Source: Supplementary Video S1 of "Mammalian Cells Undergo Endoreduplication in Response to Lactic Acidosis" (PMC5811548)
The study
The authors expose cultured human cell lines to acidic medium, with or without lactic acid, and test whether this changes their chromosome number. They use live imaging to follow how individual cells go through the cell cycle.

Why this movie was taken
It is the control for the live imaging, with no acid stress (label: "Media: Control pH7.4"). The cells are DLD-1 human colorectal carcinoma cells carrying the two-colour FUCCI cell-cycle reporter, shown over phase contrast (grey). mCherry-hCdt1(30/120) is red and marks G1; mAG-hGeminin(1/110) is green and marks G2/M; cells with both look yellow and are in S phase. Single panel, 20x objective, one image every 5 min; the printed clock (hh:mm) runs from 00:00 to 24:00. A white arrowhead in the first frame points out a cell to follow. No scale bar is visible in the frames shown.

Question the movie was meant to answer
In control medium, how do the reporter colour and the shape of the marked cell change over time, and what becomes of that cell?

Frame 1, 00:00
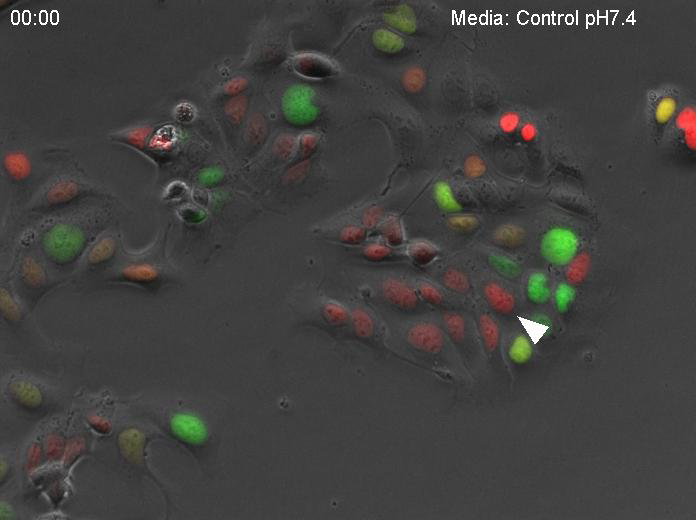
These DLD-1 colorectal carcinoma cells are cycling out of step with one another in neutral medium, and each nucleus reports its own phase through the opposing activity of two ubiquitin ligases. From work on FUCCI, APC/C-Cdh1 destroys the geminin fragment from late mitosis through G1, so the Cdt1 fragment builds up alone. Once S phase begins, APC/C is switched off and geminin accumulates, while SCF-Skp2 removes Cdt1. The overlap marks G1/S and early S, and geminin alone marks later S, G2 and M. A normal cycle should end with cell rounding, one division, and two daughters that lose geminin and regain Cdt1. The paper asks whether acid disturbs this link between DNA replication and division, and this movie sets the unstressed baseline.

The cells are flat and attached in epithelial islands with open space around them. Cdt1-only nuclei are the most numerous in the marked island, with geminin-only and double-positive nuclei among them, as expected without synchronisation. The arrowhead's tip points to an oval, Cdt1-positive nucleus without evident geminin, so that cell is in G1, spread and in interphase. How long it has been there cannot be told. Some geminin-positive nuclei are much larger than their neighbours, possibly from G2 DNA content or pre-existing polyploidy; FUCCI does not measure ploidy.

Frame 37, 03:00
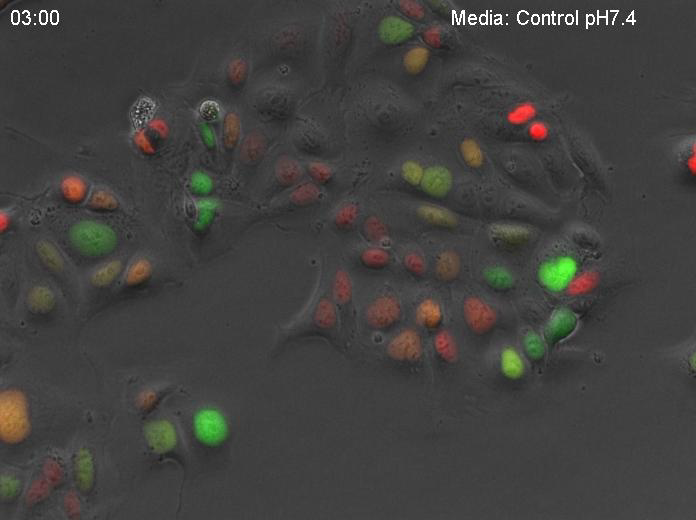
The marked cell spends its first two hours or so in G1 and then starts to leave it. Its nucleus carries Cdt1 alone until about 02:20; geminin then rises just above background and is weak but climbing by 03:00, while the cell stays flat, so APC/C-Cdh1 is probably shutting off. Several G1 neighbours shift the same way, slightly ahead of it.

Elsewhere, control cells are dividing. The large geminin-positive cell in the upper island rounds by 00:30, and by 01:00 it is rounded bodies without geminin, consistent with APC/C destroying it at anaphase. They flatten with almost no Cdt1 signal, so early G1 can be dark while the reporter rebuilds. Near the marked cell, one geminin cell rounds with diffuse signal at 01:00, then loses it. A second's geminin spreads through its body by 02:30, probably after nuclear envelope breakdown.

One refinement: a double-positive cell at the upper edge rounds at 01:30 and yields two Cdt1-positive daughters by 01:40, so overlap here need not mean S phase; Cdt1 probably persists or returns before mitosis in some cells.

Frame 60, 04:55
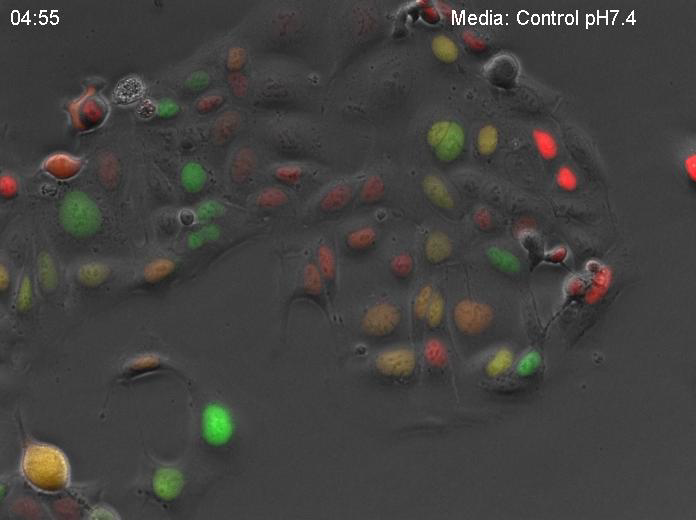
The marked cell and much of its cluster are now moving from G1 into S phase. The marked cell is the large flat nucleus at the lower right of the cluster. Its geminin keeps climbing over these two hours while Cdt1 stays high, making it double-positive, as expected when APC/C-Cdh1 activity falls. Its neighbours on the near side are slightly further along; others stay Cdt1-only. No Cdt1-only cell in the cluster rounds or divides.

Further along in the cycle, geminin loss follows rounding. The second geminin cell noted earlier is dark by 03:10-03:20. A faint double-positive cell above the cluster rounds at 03:40 and by 04:00 leaves two Cdt1-positive daughters, supporting the view that overlap can persist up to mitosis. A bright double-positive cell at the cluster's lower edge differs: its geminin starts to fall slowly from about 03:20 while it stays flat.

The brightest geminin cell, whose nucleus is lobed, behaves less cleanly. Its geminin spreads into the cytoplasm at 03:30-03:40, probably at nuclear envelope breakdown. The cell then retracts and protrudes blebs, and geminin vanishes between 04:15 and 04:35, leaving irregular, partly Cdt1-positive bodies. Abnormal, perhaps multipolar, division seems plausible; death is not excluded.

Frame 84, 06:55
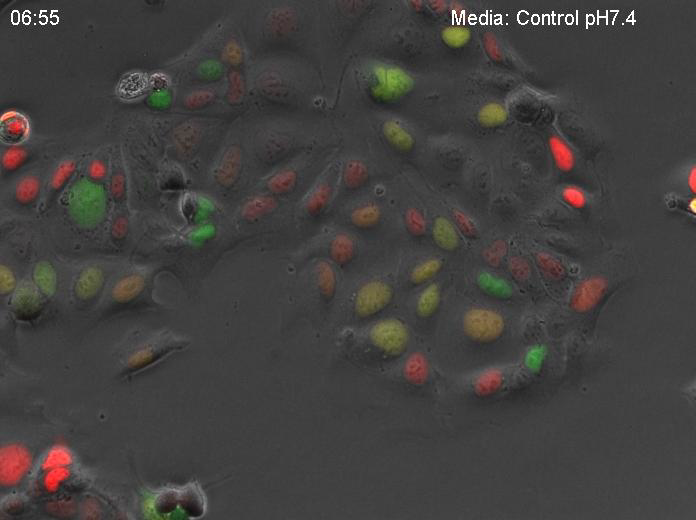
The marked cell is in S phase: its flat nucleus gains geminin steadily while Cdt1 barely falls, and several neighbours are further ahead, as expected when APC/C stays off and SCF-Skp2 begins to remove Cdt1.

Mitotic exits elsewhere repeat the geminin switch. The bright double-positive cell below the islands splits into two Cdt1-positive daughters by 05:35, which clump and bleb before parting. The isolated geminin-positive cell rounds by 06:15 and is a dark, paired body by 06:55. A geminin-positive cell in the left island shows diffuse signal at 06:15, rounds, and is dark by 06:55. There, a Cdt1-positive cell also rounds at 04:55 and divides by 05:10; one daughter settles against the large geminin-positive nucleus.

The double-positive cell at the cluster's lower edge breaks the pattern. Its geminin drains over about three hours and is nearly gone by 06:15, yet it keeps one flat nucleus with steady Cdt1. So slow a loss without rounding argues for APC/C-Cdh1 reactivation and return to a G1-like state without mitosis. In other cells, bypassing mitosis from G2 yields tetraploid G1 cells (PMC12316910).

The blebbing remnants noted earlier now appear as several flat, Cdt1-positive nuclei, favouring abnormal division over death.

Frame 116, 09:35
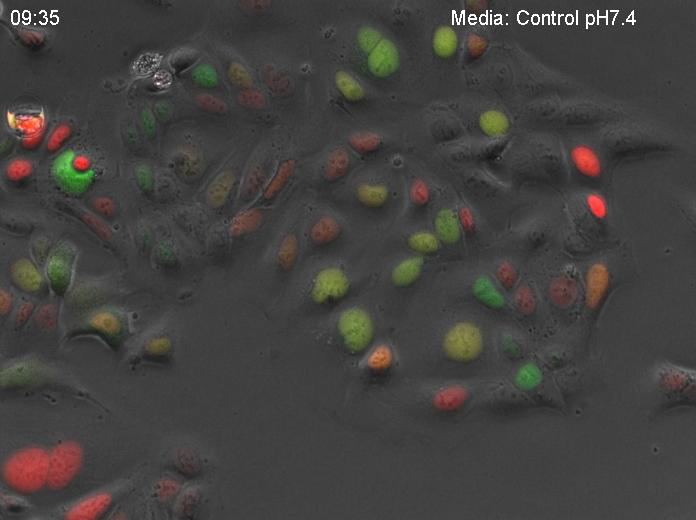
The marked cell advances slowly through S phase towards G2. Its flat nucleus enlarges and keeps gaining geminin, drawing level with its gently declining Cdt1 by about 09:30, as expected while SCF-Skp2 is active and APC/C is off. Its large neighbours are already geminin-dominant. A Cdt1-positive cell at the lower edge starts gaining geminin by about 08:40, while the cell beside it that lost geminin without dividing stays Cdt1-only. Neither geminin-only cell in the cluster rounds, and no labelled cluster cell divides.

Mitosis is much faster. A double-positive cell in the left island is already a sphere by 07:05 and splits into two Cdt1-positive daughters by 07:45. The neighbouring geminin-only pair rounds and loses its signal by the same time. Below the islands, a daughter nucleus from the earlier double-positive division comes to lie against a larger Cdt1-positive nucleus by about 08:20, and the two stay together.

Several nuclei that were nearly dark, mostly in the left island, acquire faint geminin without visible Cdt1, so some cells probably express too little Cdt1 reporter to reveal G1.

From about 08:10 the large geminin-positive nucleus there bends into a crescent around the small Cdt1-positive daughter that had settled against it. Engulfment is likely, though overlap remains possible.

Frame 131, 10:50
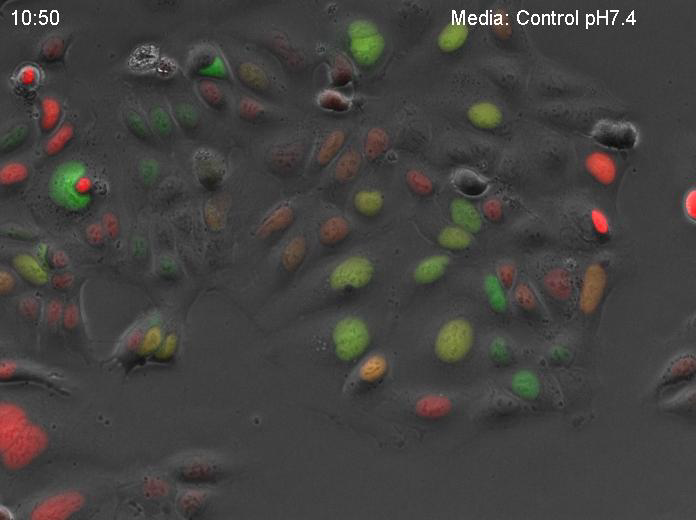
Several cells complete mitosis in this interval, and geminin is lost much faster than it was gained. In the left island, two neighbours with geminin already spread through their cytoplasm, probably after nuclear envelope breakdown, round up by 09:50. They divide by about 10:00 and 10:10, leaving daughters with Cdt1 and no evident geminin, as expected when APC/C becomes active at anaphase. Their retraction opens a gap in the sheet, and the second pair's daughters settle on opposite sides of it.

The double-positive cell above the marked cluster is round by 10:25, still carries diffuse geminin at 10:40, and is two Cdt1-positive daughters at 10:50. Two reporter-dark cells also round up, and one splits into a pair by 10:30, so FUCCI misses some divisions.

The marked cell stays flat, and its geminin now exceeds its Cdt1, placing it in later S phase or G2. The lower-edge cell continues towards S phase. The crescent nucleus and its Cdt1-positive body stay together, making chance overlap less likely.

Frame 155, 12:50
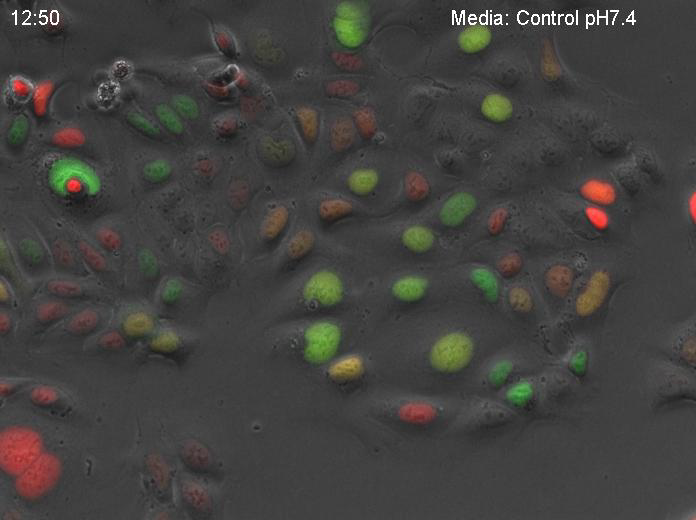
The marked cell moves towards G2, still flat and without a division: its geminin rises slowly, Cdt1 drifts down and its nucleus keeps enlarging. The lower-edge cell gains geminin until it matches its Cdt1, and a small flat neighbour of the geminin-only cell begins the same shift after about 11:50, suggesting that APC/C-Cdh1 has shut off there too. The other large nuclei stay geminin-rich.

The left island supplies the divisions. One faint double-positive cell is round by 11:00 and splits at about 11:10 into two unequal Cdt1-positive parts. The cell below it carries diffuse reporter from about 10:55 to 11:40, probably after nuclear envelope breakdown, and is a Cdt1-positive pair by 11:55. Near the top, a double-positive cell rounds by 12:10 and leaves Cdt1-positive daughters by 12:30; its geminin-only neighbour also rounds, around a dark inclusion, and loses geminin by 12:35, but its outcome is unclear.

The dark rounded cells re-flatten without reporter, and spreading neighbours close the gap in the sheet. The geminin crescent now wraps further around its Cdt1-positive body, which favours engulfment.

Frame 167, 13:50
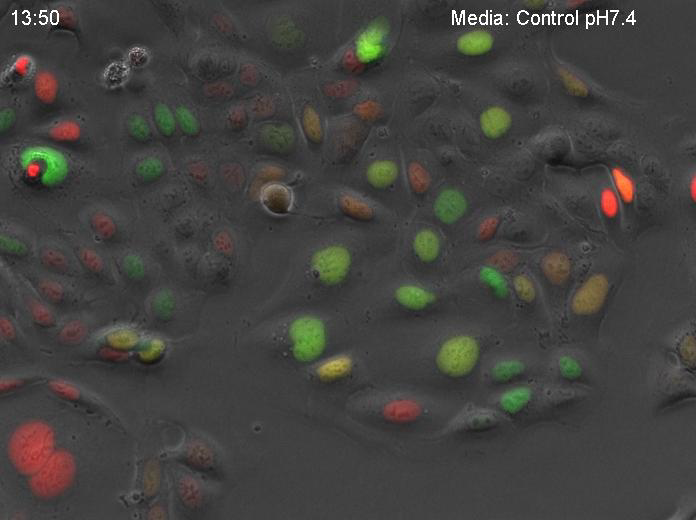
A double-positive cell between the two islands enters mitosis. Its nuclear signal begins to blur at about 13:15, the reporter spreads through the cell by 13:30, probably as the nuclear envelope breaks down, and the cell pulls in its edges to become a phase-bright sphere by 13:50. It keeps both reporters and has not divided, as expected before APC/C destroys geminin at anaphase. Cdt1 reporter is again present at mitotic entry.

The marked cell stays flat with an intact, geminin-dominant nucleus, consistent with late S or G2. The lower-edge cell and the small flat neighbour gain geminin relative to Cdt1, fitting slow progress through S phase.

Near the bright Cdt1-positive daughters, a reporter-dark cell retracts from about 13:40 and opens a gap; it may be rounding for mitosis. At the top of the left island, neighbours re-flatten over the gap, with weakly Cdt1-positive nuclei consistent with G1. The geminin crescent now bends around a dark space holding the Cdt1-positive body, probably an engulfment vacuole.

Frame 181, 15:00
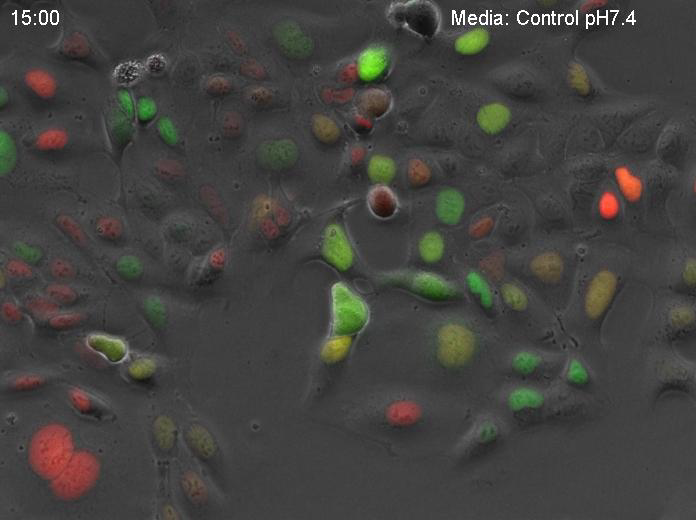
The marked cell reaches mitosis after about twelve hours of slow geminin gain. Its nucleus, about twice its area at 00:00, is sharp at 14:55 and begins to blur at 15:00 with both reporters inside, probably as the nuclear envelope breaks down.

Its neighbours lead. In one large geminin-rich cell, the reporter begins to blur by 14:15 and fills a teardrop-shaped body at 14:25. The cell is a bright sphere by 14:50, but at 15:00 it is angular and still geminin-positive, with no daughters resolved. A smaller geminin-rich neighbour has diffuse signal by 14:55, so it too is probably entering mitosis.

Between the islands, the sphere seen at 13:50 breaks into Cdt1-positive bodies by 14:15, which are flattening by 15:00. A cell with diffuse reporter above the cluster becomes a Cdt1-positive pair by 14:50. A Cdt1-dominant cell beside it loses its compact nuclear signal at 14:35 and rounds by 14:50, again with Cdt1 present at mitotic entry. The retracting reporter-dark cell rounds by 14:00 and splits by 14:10, and the gap then closes.

The crescent nucleus regains an oval outline by about 14:30 as its Cdt1-positive body slides to the edge, and both leave view, so the outcome of that engulfment is not recorded.

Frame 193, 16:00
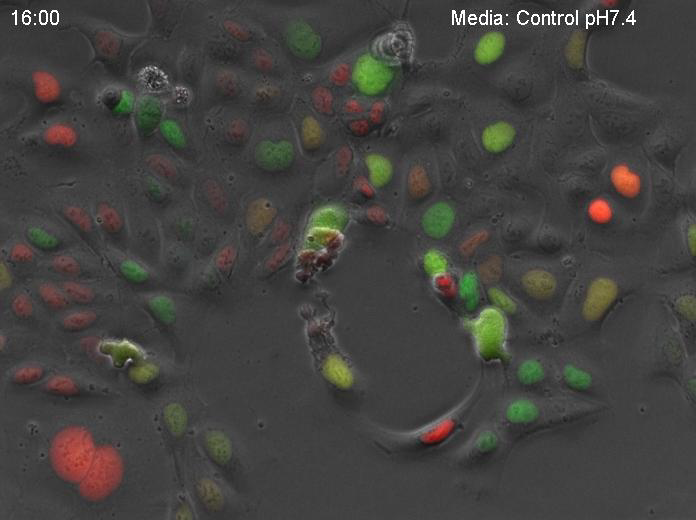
The marked cell is in mitosis. Its reporter disperses through the cell between 15:00 and 15:10, probably at nuclear envelope breakdown, and the flat cell pulls into a phase-bright sphere by 15:35. It is oblong at 16:00, still double-positive and undivided, as expected before APC/C clears geminin.

The other large cells of its cluster enter mitosis around it, and some deform. The angular geminin-rich cell elongates and throws out beaded tails from about 15:30 while its geminin persists to 15:45, so its distortion began before APC/C cleared the reporter. Geminin then goes by 15:55, and blebbing Cdt1-positive remnants lie against its neighbours by 16:00. Abnormal mitotic exit seems likely, but death remains possible. A fourth large cell, pressed against these remnants, blurs at 15:50 and contracts by 16:00.

The smaller neighbour rounds by 15:20 and splits into two geminin-free lobes at 15:35, which then nestle together.

These retractions enlarge the gap, where the Cdt1-only cell that earlier lost geminin without dividing stretches along the margin. Above, the Cdt1-dominant sphere divides by 15:10 into Cdt1-positive daughters, so ordinary division continues.

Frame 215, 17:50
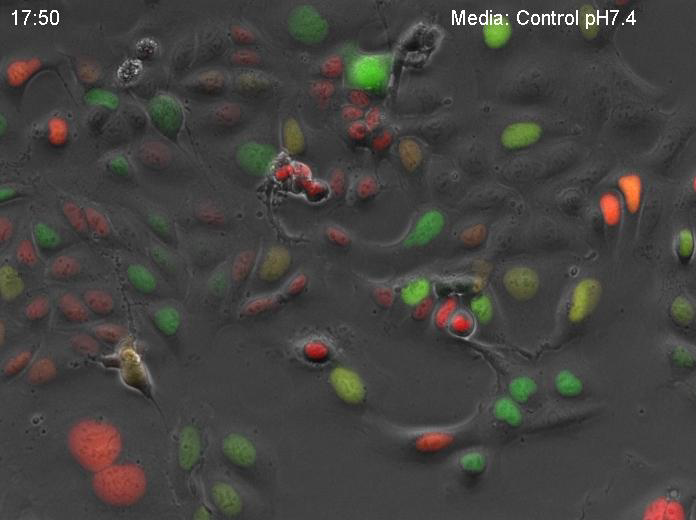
The marked cell divides. It is constricted but still geminin-positive at 16:05 and trails a twisted tail at 16:20. Geminin then disappears within about ten minutes, and at 16:30 the cell is two Cdt1-positive lobes, roughly 85 minutes after nuclear envelope breakdown began. Its tail blebs into beads, but by 16:40 there are two compact Cdt1-positive nuclei in separate bodies. By 17:50 one daughter is spreading while the other is still round, so this is one division into two, with APC/C destroying geminin at exit.

The fourth large cell rounds with a compact Cdt1-positive remnant of the angular cell on or inside it, puts out protrusions at 16:55, loses geminin by 17:30 and is a lumpy group of Cdt1-positive bodies at 17:50; the group may mix both cells. The lower remnant of the angular cell holds one compact Cdt1-positive nucleus, favouring abnormal exit over death.

A geminin-only cell beside the new daughters is spherical from 16:35 to 17:30 and nearly dark at 17:50. Above, a double-positive cell loses its compact nucleus by 16:35 and leaves Cdt1-positive nuclei by 17:30. The lower-edge cell that had lost geminin without mitosis begins to regain it by about 17:15, suggesting renewed S-phase entry.

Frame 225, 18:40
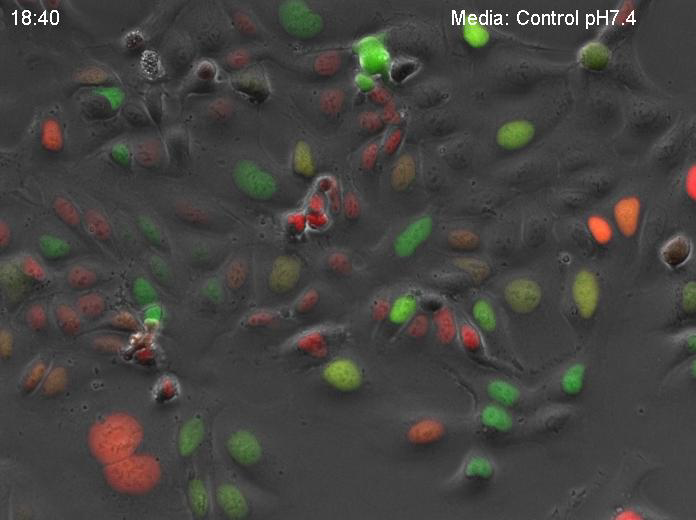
The marked cell's two daughters settle into early G1. Their Cdt1-positive, geminin-free nuclei narrow, and the rounder one flattens by about 18:35, so both survive the blebbing exit. The lone Cdt1-positive cell at the gap's edge also flattens, but its nucleus is lobed, so segregation may have been faulty. The lumpy group keeps several Cdt1-positive bodies; ploidy remains unknown.

Both orderly and untidy mitoses continue. In the left island, a teardrop-shaped geminin cell rounds, then gives two reporter-dark daughters between 18:25 and 18:30, consistent with rapid APC/C-driven degradation. Below, an angular double-positive cell splits unevenly by 18:00; both parts become Cdt1-positive, and the upper keeps blebbing. The brightest geminin cell rounds at 18:00 but then deforms, retaining geminin in its body and a bleb at 18:40, so distortion again precedes APC/C clearance. A double-positive cell rounds in the upper island, probably entering mitosis.

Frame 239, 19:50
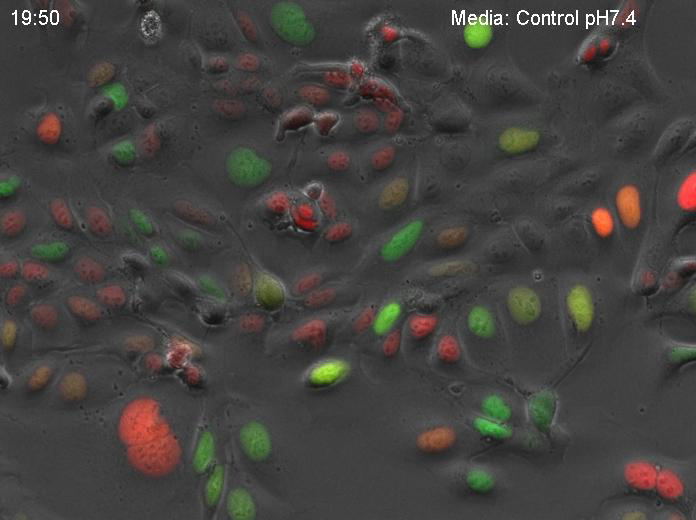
A wave of mitoses passes through the sheet, and whether a cell stays round or deforms does not alter the geminin switch. The rounded double-positive cell in the upper island keeps both reporters until 19:15, loses geminin by 19:25 and divides into two Cdt1-positive daughters by 19:30. A double-positive cell above the lumpy group spreads its reporter by 19:05, rounds by 19:40 and is a Cdt1-positive pair ten minutes later. The brightest geminin cell, already distorted, clears geminin by about 19:25, leaving scattered Cdt1-positive bodies, so APC/C activates there too, though segregation is doubtful.

In the left island, two neighbouring geminin-only cells release their reporter by 19:05, deform, and go dark between 19:25 and 19:40; daughters are not clear. A double-positive neighbour and a geminin-only cell lower down have diffuse reporter but remain teardrop-shaped or stretched, suggesting incomplete detachment from the substrate at mitotic entry.

The lumpy group keeps several Cdt1-positive bodies and survives. The marked cell's two daughters move apart, flat and Cdt1-only, so both remain in G1.

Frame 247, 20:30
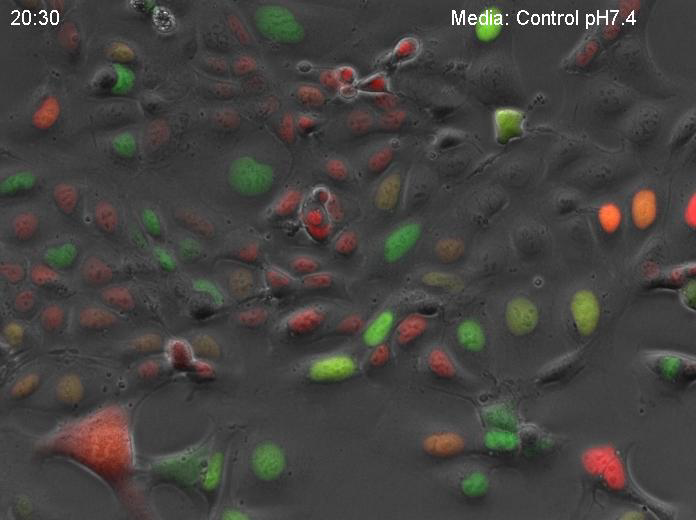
The teardrop-shaped double-positive cell in the left island completes mitosis, showing that incomplete rounding need not prevent division. It is nearly spherical by 20:05, loses most geminin while elongating at 20:10, and is two Cdt1-positive daughters by 20:15. One daughter travels up the thin process the mother kept, which probably acts as an adhesive track. The teardrop-shaped geminin cell on the right goes dark by 20:05 and a dark body likewise lies along its process, suggesting the same route.

A giant Cdt1-rich cell enters what is probably mitosis. Its two pressed-together nuclei, side by side since about 08:20, draw into one outline by 20:00 and release their reporter together by 20:05, so they share one cytoplasm. The cell then retracts into a triangle. Its Cdt1 is accompanied by weak geminin that has crept up since about 14:30, which favours nuclear envelope breakdown at mitotic entry over rupture or death.

A double-positive cell in the upper island releases its reporter, then contracts into an angular body that keeps geminin. Beside the giant cell, a geminin-only cell releases its reporter by 20:25. The marked cell's daughters remain essentially Cdt1-only in G1.

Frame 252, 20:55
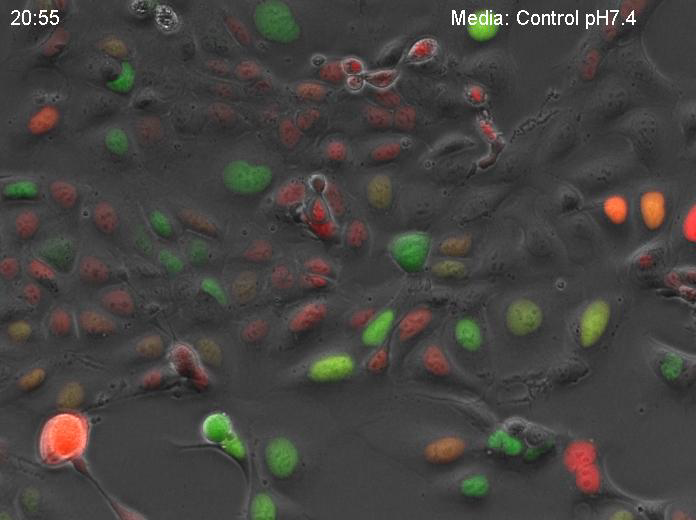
The giant Cdt1-rich cell now looks more like a cell in mitosis than a dying one. It pulls in from a triangle to a smooth sphere by about 20:45, tethered by a long retraction fibre and without blebbing. It keeps strong Cdt1 and weak geminin, both concentrated by rounding into a thicker body. It has not divided, so mitosis is likely but unproven. Its geminin-only neighbour rounds faster, contracting at 20:35 and forming a sphere by 20:40; it is still geminin-positive at 20:55, as expected before APC/C activates at anaphase.

The angular cell in the upper island loses most geminin between 20:30 and 20:40, then breaks by 20:45 into Cdt1-positive bodies that spread apart along its process. Division with poor detachment is plausible; fragmentation is not excluded.

Two more geminin-only cells, one above the marked cell's daughters and one in the left island, release their reporter, and the first contracts into a teardrop, probably entering mitosis. In the marked cell's two daughters geminin is just becoming detectable, about four hours after they formed, so APC/C-Cdh1 is probably beginning to shut off.

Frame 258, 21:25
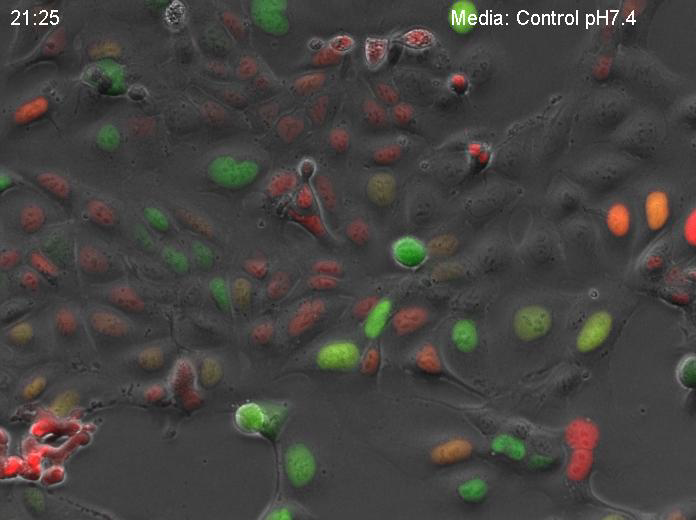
The giant Cdt1-rich cell leaves mitosis without a clean two-way division. It stays a sphere until about 21:05. By 21:10 its weak geminin is going, leaving Cdt1 alone, as expected if APC/C has activated. It elongates at 21:15, and by 21:25 it is a branching set of Cdt1-positive lobes. A multipolar division or failed cytokinesis with violent blebbing is plausible for so large a cell, but death is not excluded.

Its spherical geminin-only neighbour is undivided and still geminin-positive. Another, above the marked cell's daughters, rounds fully by 21:05 and also holds its geminin, so both are probably before anaphase. In the upper left, a geminin-only cell whose nucleus curves around a dark, reporter-free body spreads its reporter by about 21:15, probably at nuclear envelope breakdown with the body still inside or alongside.

In the upper island, the angular cell's products stay compact and Cdt1-positive, their fate still open. Nearby products of the brightest geminin cell become dense and speckled, making death more likely there.

The marked cell's daughters both gain geminin on top of Cdt1, so they are moving from G1 towards S phase.

